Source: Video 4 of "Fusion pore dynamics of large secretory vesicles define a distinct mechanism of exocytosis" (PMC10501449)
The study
The authors dissect naturally secreting salivary glands from third-instar Drosophila larvae, image them live in culture, and use drugs and genetics to test what controls the fusion pore, the opening that connects a fused large secretory vesicle to the cell's apical surface.

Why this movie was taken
It tests branched actin. Glands are treated with 500 µM CK666, an inhibitor of the Arp2/3 complex, immediately before imaging, with the drug present throughout. Green is Glue-GFP (Sgs3-GFP, endogenous promoter), the vesicle cargo; magenta is LifeAct-Ruby (c135-GAL4), which marks F-actin. Left: gland overview, both channels merged, confocal Z-projection; clock in mm:ss from treatment, 00:00 to 15:44; scale bar 20 µm. Right: one vesicle at higher magnification, super-resolution (SRRF) intensity projection, with LifeAct-Ruby on top, Glue-GFP in the middle and the merge at the bottom; clock relative to that vesicle's fusion, which is time zero in the second frame, -00:16 to 15:28; scale bar 1 µm. Frames are 16 s apart.

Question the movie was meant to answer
When Arp2/3 is inhibited, what happens over time to vesicles, their F-actin, their cargo and the fusion pore?

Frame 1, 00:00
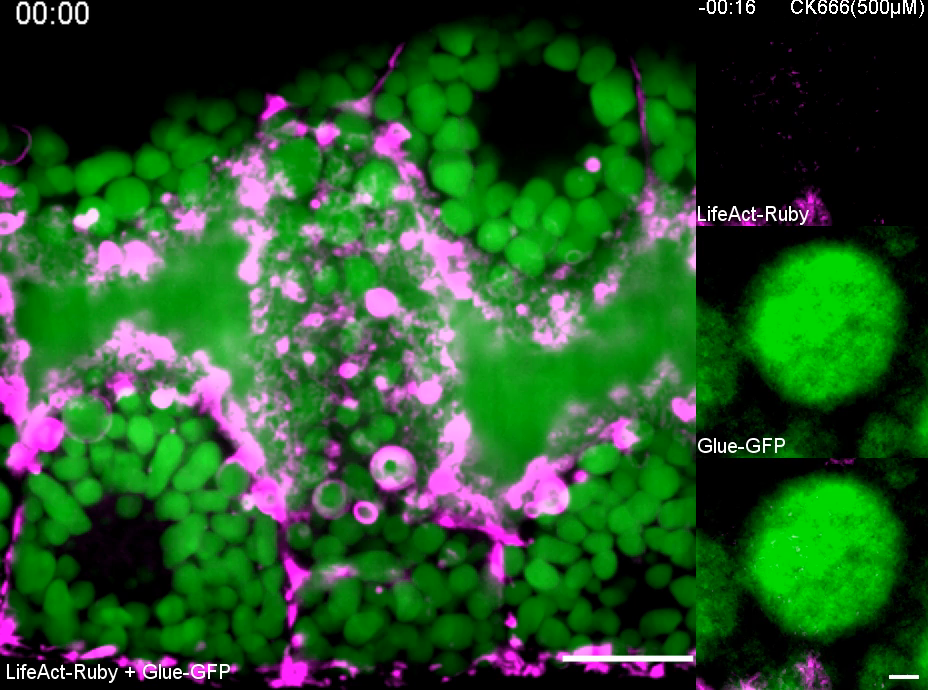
These larval salivary gland cells store glue in micrometre-scale vesicles and secrete it into a shared lumen. The cytoplasm is packed with Glue-GFP vesicles around large, unlabelled nuclei. LifeAct-Ruby marks the F-actin-rich apical surface bordering the lumen, with thinner actin lines along lateral cell borders. From other work, a vesicle fuses with the apical membrane, its fusion pore widens, and F-actin assembles on its membrane. Myosin II then helps the actin coat squeeze out the viscous glue, while the pore stays limited enough to keep vesicle membrane from merging fully into the apical surface. CK666 asks which of these steps need Arp2/3-built branched actin: coat assembly, squeezing, or pore control.

The gland is already secreting at drug addition: glue fills the lumen, and several vesicles near the apical surface wear LifeAct rings, indicating that they have fused. These coats probably began before the inhibitor could act, so they are not yet evidence of a drug effect. Deeper vesicles are uncoated and presumably unfused.

The magnified vesicle, about 5 µm across and 16 s before its own fusion, is round, full of glue and lacks an actin coat. Dense F-actin lies just beyond one end, probably the apical surface where it will fuse.

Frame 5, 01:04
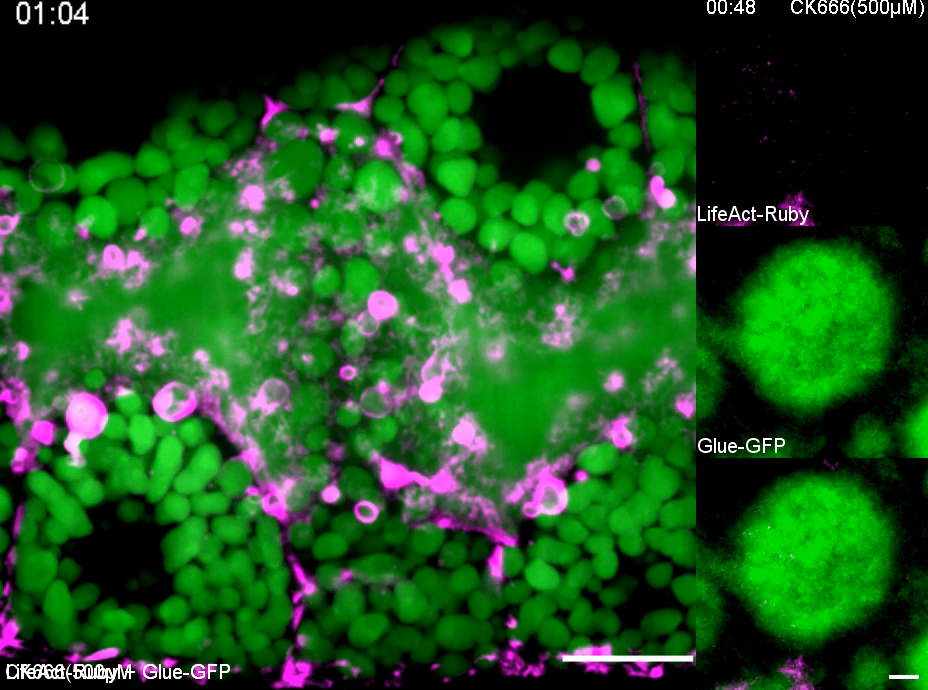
The gland keeps fusing vesicles and building actin coats during the first minute in CK666, so Arp2/3 is probably not yet fully blocked. The large vesicle beside the lumen at lower left, paler than its unfused neighbours, goes from a faint LifeAct ring to a thick coat; its glue core shrinks and is hidden by 01:04, and an actin-rich tail extends into the cytoplasm. New rings appear on other vesicles, and one already coated vesicle near the lower apical border shrinks to a compact actin spot, which suggests squeezing still works there.

Meanwhile, LifeAct dims along the whole cell cortex, with the apical surface becoming patchier and the lateral and basal signals each losing about 30%. Branched cortical filaments may be turning over without replacement, but a loss this general could also include bleaching, so it is not specific evidence about apical actin.

The magnified vesicle behaves differently: 48 s after fusion it is still round, about 3% wider than before, and has no continuous coat. In untreated vesicles of the same study, LifeAct appears 30–50 s after fusion. Its glue is slightly paler, possibly from water entering through an open pore, but it is not being squeezed out.

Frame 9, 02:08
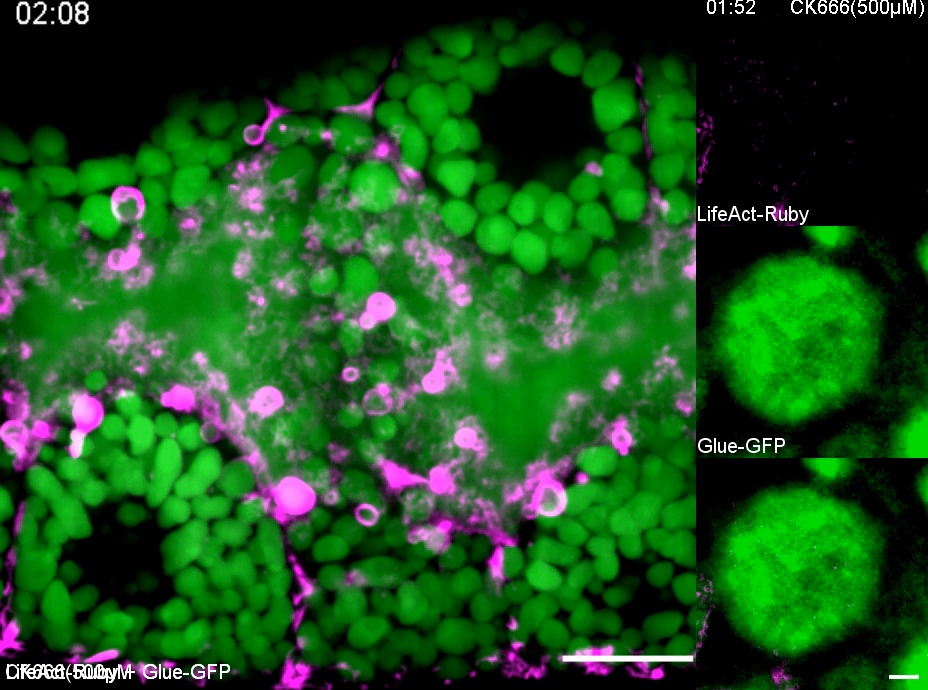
Two minutes into CK666, the gland still fuses vesicles and builds actin coats, but their fates are diverging. A vesicle on the upper left side of the lumen goes from a faint LifeAct ring to a thick coat within 16 s, and one at the lower apical corner gains a coat that soon hides its glue core. Either Arp2/3 block is incomplete, or other nucleators suffice to start a coat; earlier work in this gland shows the formin Dia builds linear filaments on fused vesicles.

Some vesicles still squeeze: the faint ring at far upper left shrinks to a spot within about 32 s, and the coated vesicle beside the lower left lumen compacts. Others, including the large ring at lower right, keep their coats with little change in size, perhaps early stalling.

The magnified vesicle, 112 s after fusion, remains full-sized without a continuous coat. Its glue has become uneven, with a paler patch, consistent with slow dilution rather than contraction.

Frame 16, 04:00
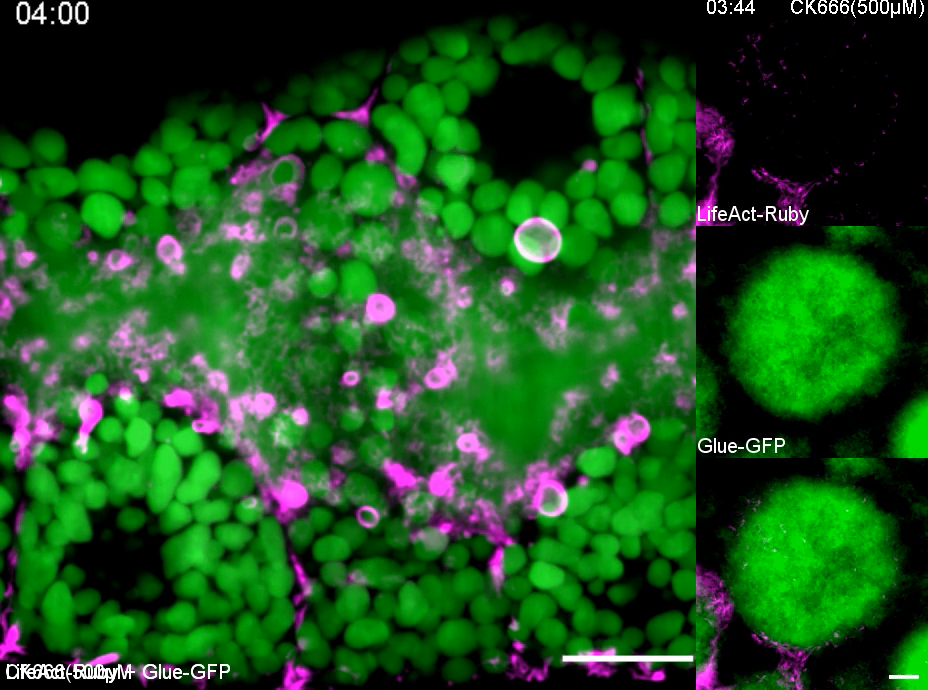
Four minutes into CK666, the gland can still run whole secretion cycles, but not in every vesicle. The upper-left vesicle that was thickly coated at 02:08 squeezes to a compact actin-rich body by 02:40, then largely loses its LifeAct signal, so contraction and coat disassembly both still work there. At the right-hand apical border, a vesicle with a faint ring at 03:12 gains actin and shrinks by 04:00.

Below the upper-right nucleus, a larger vesicle builds a bright, continuous coat from 03:12, yet over the next 48 s it stays about 6.6 µm across and its glue signal does not fall. A coat is therefore not immediately followed by squeezing; this may be a delay or a contraction defect. The large lower-right ring also keeps its 5 µm width, strengthening the case for stalling.

The magnified vesicle, 3:44 after fusion, remains full-sized and glue-filled. Sparse LifeAct specks now dot its rim, and a denser actin patch touches its lower end, possibly near the pore. This looks like delayed, patchy assembly rather than a working coat.

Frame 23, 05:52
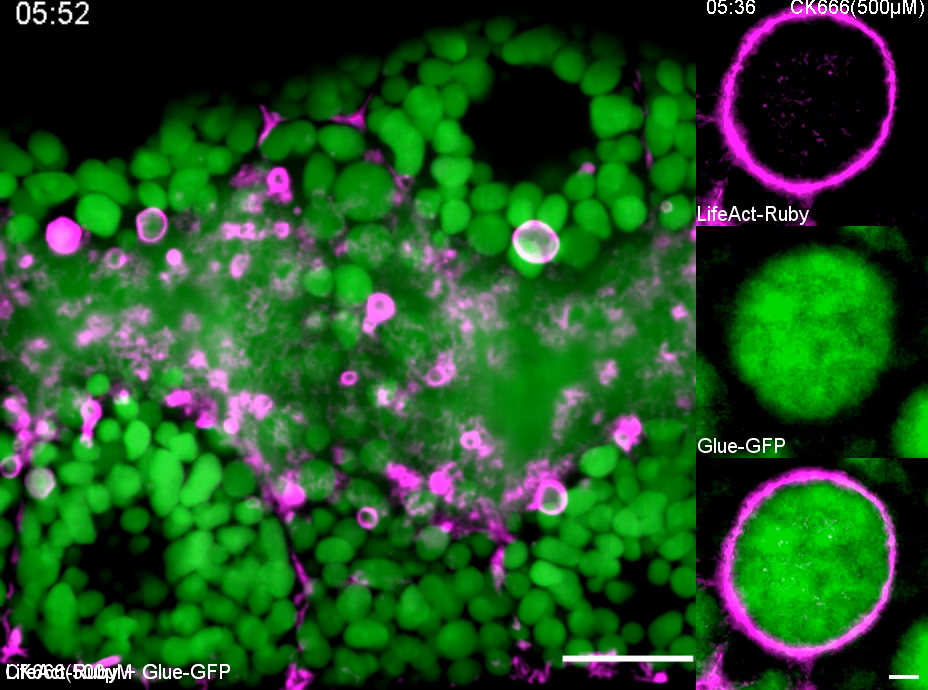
The magnified vesicle finally builds a complete actin coat, but it does not squeeze. The specks on its rim multiply, join into a thin, nearly continuous shell by 4:32 after fusion, and thicken through 5:36, especially on the side facing neighbouring actin. The specks I called patchy assembly were therefore the start of a real coat. Polymerisation at the membrane probably continues through formins, or through residual Arp2/3, so CK666 may delay the coat rather than abolish it; from other work, F-actin reaches these vesicles before Arp3 does (PMC4686765). While uncoated, the vesicle swelled slightly, from about 5.4 to 5.7 µm, as its glue paled, which fits water uptake. From 4:32 to 5:36 its size and glue barely change, so a coat this new has not yet produced effective contraction.

Elsewhere, contraction still works: at far upper left, a pale vesicle gains a ring by 04:32, coats heavily within 16 s, and narrows from about 7 to 5 µm by 05:52 as its glue core disappears. The ring at the upper edge of the lumen shrinks too. A fresh ring forms beside the former at 05:36. By contrast, the coated vesicle below the upper-right nucleus has nearly held its size for over two minutes, strengthening the case for stalling. Pore width cannot be read directly here.

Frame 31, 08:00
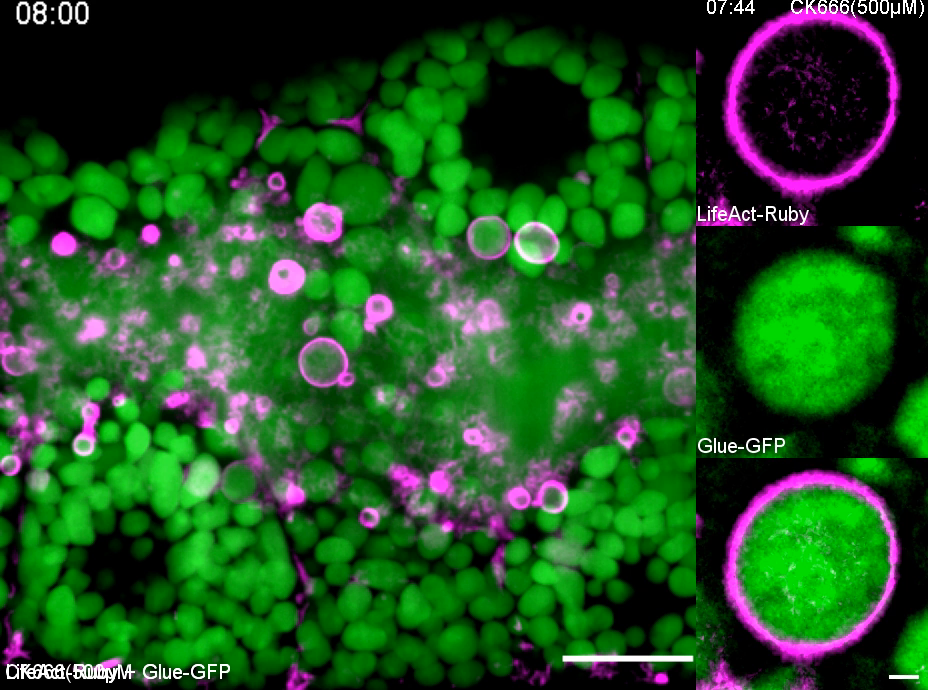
The magnified vesicle now has a mature actin coat and still does not squeeze its glue out. Its shell thickens until about 6:24 after fusion and then holds steady as a continuous ring to 7:44. The vesicle narrows only about 3% over this interval, from 5.6 to 5.4 µm, and its glue becomes no paler, so the coat may exert weak force without opening the way for cargo. I earlier suggested the coat was too new to contract; after more than three minutes of continuous coverage, that explanation is weaker. Coat-building has been largely uncoupled from cargo release. Filaments made with little branching may not form a network Myosin II can contract well, or a narrow or closed pore may trap the glue.

The gland keeps fusing vesicles. One left of centre gains a faint ring at 06:08, a strong one by 06:40, then its glue core shrinks inside a thickening coat. The ring that formed at upper left at 05:36 collapses to a spot by about 06:40. Large new rings appear mid-gland and beside the coated vesicle below the upper-right nucleus by 07:44–08:00. The latter vesicle had already been round, enlarged and pale for several minutes without actin, so the magnified vesicle's late coat is not unique. Its older coated neighbour has shrunk little in nearly five minutes, a clear stall.

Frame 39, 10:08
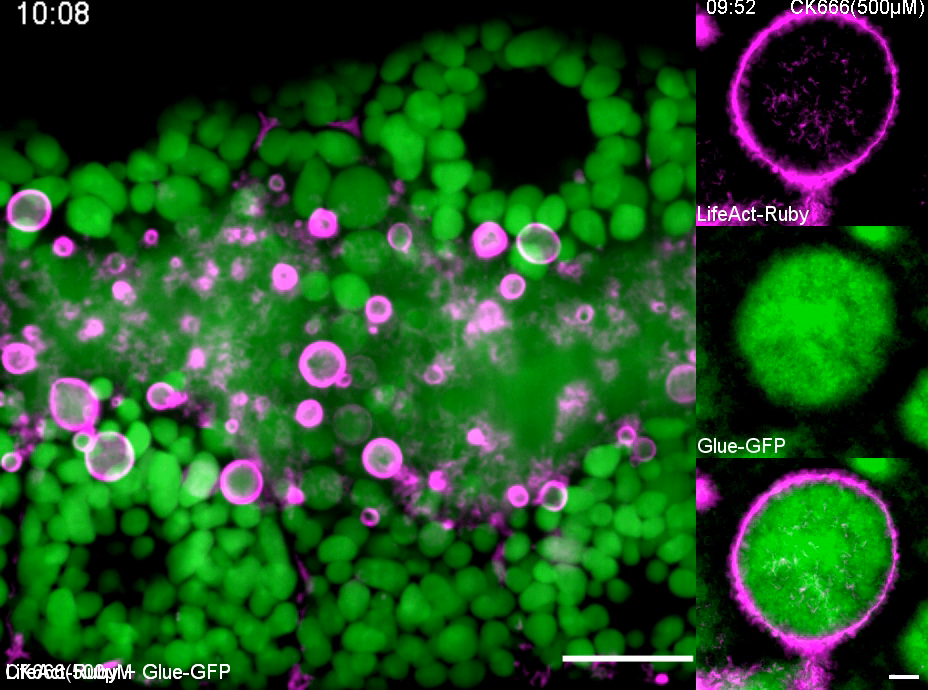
The magnified vesicle's actin coat is now thinning without having squeezed out the glue. Its LifeAct shell stays thickest until about 8:00 after fusion, then becomes thin and ragged by 9:52. The vesicle keeps narrowing very slowly, to about 5.2 µm, so weak constriction or water loss is under way, but most of the glue stays inside; a young coat no longer explains the stall. The actin link at its lower end, faintly present since coating began, grows into a stalk reaching the dense actin below, and from about 8:48 the vesicle tapers toward it. This may be a narrow neck at the pore, perhaps under tension; trapped glue would fit a constricted pore, but the opening itself is unresolved. A stalled vesicle in an untreated gland of the same study also tapers to the apical surface as its coat thins, so this shape marks stalling rather than Arp2/3 loss alone.

Across the gland, full-sized coated vesicles accumulate. Two at lower left, one at far upper left and one near the lower apical border go from faint to strong rings within roughly a minute, so coats grow quickly once started; the lower-border vesicle had stood pale and uncoated for minutes before that. Some contraction persists: the ring beside the long-stalled vesicle thickens and narrows around a shrinking glue core, whereas that stalled neighbour nearly keeps its size as its LifeAct dims. The large mid-gland ring thickens but barely shrinks.

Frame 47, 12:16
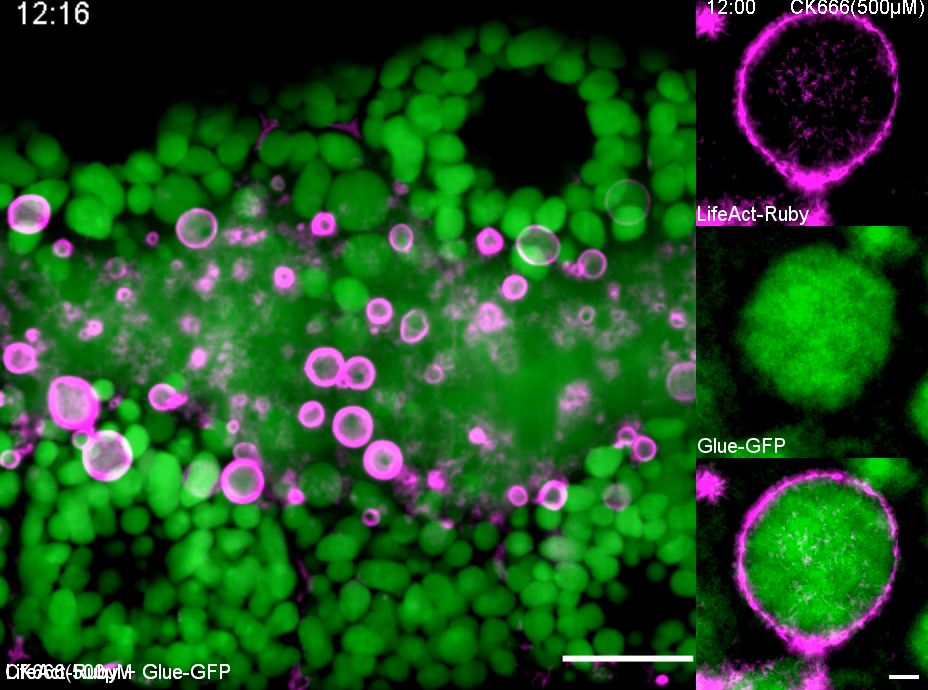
About twelve minutes into CK666, the gland still recruits actin to new vesicles, but few of them complete squeezing. Two mid-gland vesicles that were pale and barely outlined at 10:08 gain clear rings by 10:56 and thicken, yet keep their size. Earlier in this movie, some coated vesicles compacted within a minute. New rings also form at the upper left and near the long-stalled vesicle around 12:00. Glue paling before strong coating suggests that these pores can open and cargo can dilute or hydrate without contraction. Contraction is slowed unevenly, not abolished: the ring beside the stalled vesicle shrinks further, and the large mid-gland ring, about 7 µm wide when it formed, has crept down to about 6 µm.

The magnified vesicle, now about 5.1 µm across, has almost stopped narrowing and keeps most of its glue. Its coat stays thin and uneven but does not disappear. Actin is concentrated at its lower end, which tapers more sharply toward the stalk. This would fit a persistent narrow neck retaining the glue, though pore width remains unresolved.

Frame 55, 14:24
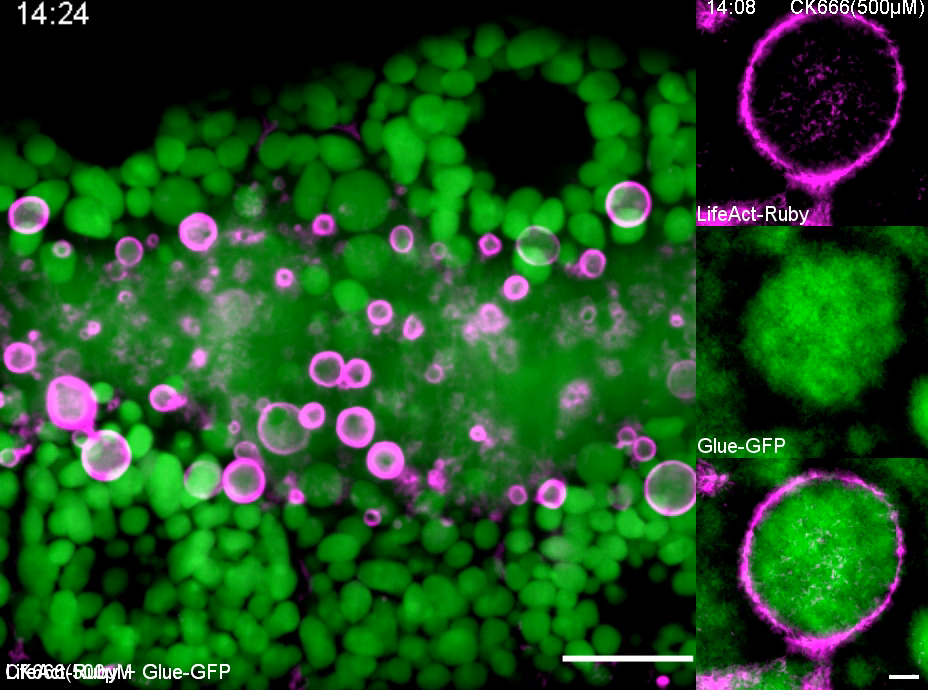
Twelve to fourteen minutes into CK666, the gland still gives vesicles new actin coats, but the new ones join a growing stalled population. A vesicle beside the upper-right nucleus goes from a faint LifeAct ring to a strong one by about 13:04, then keeps its width of 6.6 µm. At lower right, a very large vesicle, about 8 µm across, is outlined by 13:20, and its ring strengthens without shrinking. Both had been round, large and pale, yet uncoated, for five minutes or more, so they probably fused long before actin arrived. Another large, pale vesicle is faintly outlined mid-gland by 13:52 and ringed by 14:24. Paling before coating suggests that glue dilutes through an open pore. Hydration could account for the size: after Arp2 or Arp3 knockdown in this gland, fused granules enlarged without compound fusion (PMC4686765). The older mid-gland rings differ: two barely shrink, while the large first one and its small neighbour keep narrowing slowly, and one small ring near the lumen centre compacts, so some contractility remains.

The magnified vesicle keeps its size, thin coat and actin stalk 14 minutes after fusion. Its glue is patchier and slightly paler, from slow leakage or bleaching. Its pore is therefore not necessarily closed, but no squeezing empties it.

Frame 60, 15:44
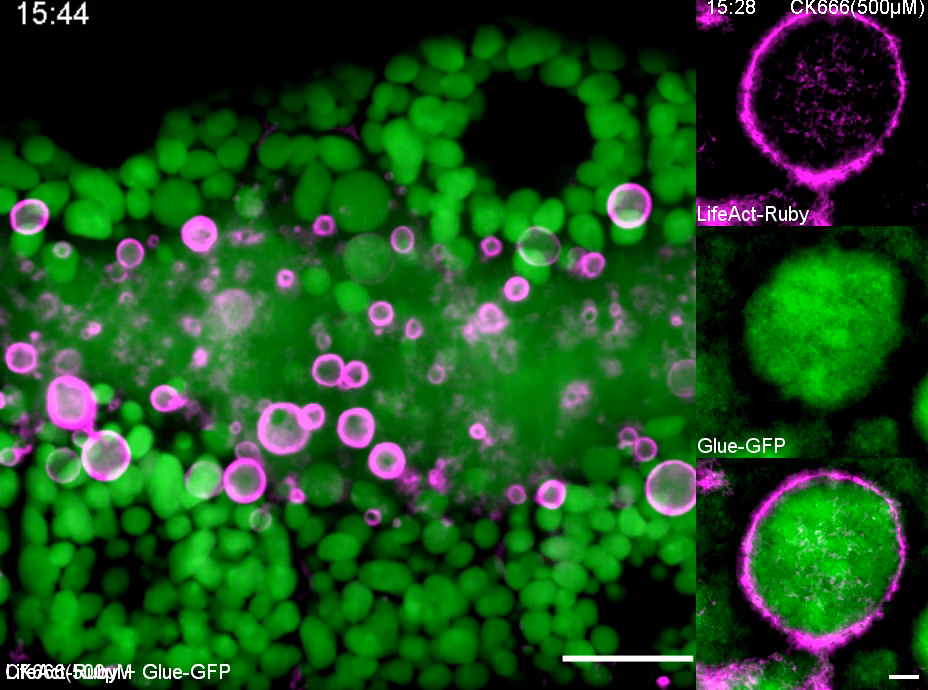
At the end of the movie, the gland is still starting new actin coats but clearing few vesicles, so stalled vesicles keep accumulating. The large, pale mid-gland vesicle first ringed at 14:24 builds a strong coat within about a minute without shrinking. A new LifeAct ring appears beside the coated lower-left vesicles, and another pale vesicle emerges at the upper side of the lumen. The upper-left coated vesicle loses its visible glue core as its actin thickens inward, so some contractility survives.

The magnified vesicle, 15:28 after fusion, keeps its size, coat and stalk. Its glue is no paler than at 14:08, so any further leakage is now too slow to see.

The movie therefore shows that actin can coat vesicles in CK666 without promptly expelling their glue: coats often arrive late, and the coated vesicles narrow slowly or not at all. Branched actin probably helps widen and stabilise the pore: a narrow pore would fit this retained cargo. Weak contraction could contribute, and the paler vesicles suggest that not every pore is tightly closed.

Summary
Larval salivary gland cells secrete glue from micrometre-scale vesicles that fuse with the apical membrane. From other work, the pore then widens and an actomyosin coat squeezes out the glue. The gland is already secreting when CK666 is added. Over the first four minutes, some vesicles still gain thick LifeAct coats and compact within a minute or so, while cortical actin dims throughout the cells. From about 04:00 more coated vesicles stall or narrow only slowly: one mid-gland vesicle takes nearly eight minutes to go from about 7 to 5 µm, and others hardly change. By 12:16, many large coated vesicles line the apical surface; at 15:44 new coats are still starting.

The magnified vesicle lacks a continuous coat for roughly four minutes after fusion and swells from about 5.4 to 5.7 µm as its glue pales. It forms a shell by 4:32, which is thickest from about 6:24 to 8:00, then thins but persists. Once coated, the vesicle narrows slowly to about 5.1 µm by 12:00, losing about a quarter of its volume, and then stops. Its lower end tapers into an actin stalk from about 8:48, and most of its glue remains at 15:28.

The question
The movie answers partly. It clearly shows that vesicles in CK666 can acquire F-actin without promptly expelling their glue: compare the magnified vesicle at 1:52, 7:44, 12:00 and 15:28 after fusion, and the accumulated rings at clock 12:16 and 15:44. A coat takes about a minute to build once it starts, but it can start late. Several gland vesicles stand round, enlarged and pale for three to six minutes or more before actin appears, so they probably fused long before. In untreated vesicles of the same study, LifeAct appears 30–50 s after fusion and most glue leaves within about three minutes. Arp2 or Arp3 knockdown in this gland likewise gives fused, enlarging granules that fail to expel glue (PMC4686765).

The pore is not resolved. Retained glue and the tapered end fit a pore that fails to widen or stay open, probably because branched actin is missing, but weak, slow contraction could contribute. A pore that closed again is also possible. Paler coated vesicles suggest that some pores leak. Untreated glands also contain occasional stalled vesicles with a tapered end and a thinning coat, so one vesicle cannot prove a drug effect. Without a matched count of fates or a pore-permeability measurement here, these causes cannot be separated.

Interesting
1. Apical, lateral and basal LifeAct fades from the first minute, and lateral and basal signals lose 90% or more by 15:44, while new coats remain bright. Actin may be redistributed to linear, formin-built coats. The fading is clear, but its cause is uncertain because focus drift or bleaching could contribute. Test: measure actin in full volumes with a vehicle control, and combine CK666 with Dia knockdown.

2. Some vesicles are pale and unusually large well before they are coated, including one about 8 µm across at lower right by the end. Several rings also touch in pairs at 12:16 and 15:44. Swelling through a leaky pore is the likelier cause, since Arp2/3 knockdown enlarged granules without compound fusion (PMC4686765). I am fairly sure of the early paling, less so that it marks fusion. Test: add fluorescent dextrans of different sizes to the lumen, and track a membrane marker.

3. The magnified vesicle's coat thins with little squeezing, then persists. An untreated stalled vesicle in the same study does the same, so coat thinning may simply follow failed release, whatever its cause. This rests on two vesicles, so confidence is low. Test: image Myosin II, Rho1 activity and LifeAct together, with FRAP of the coat, in stalled vesicles with and without CK666.

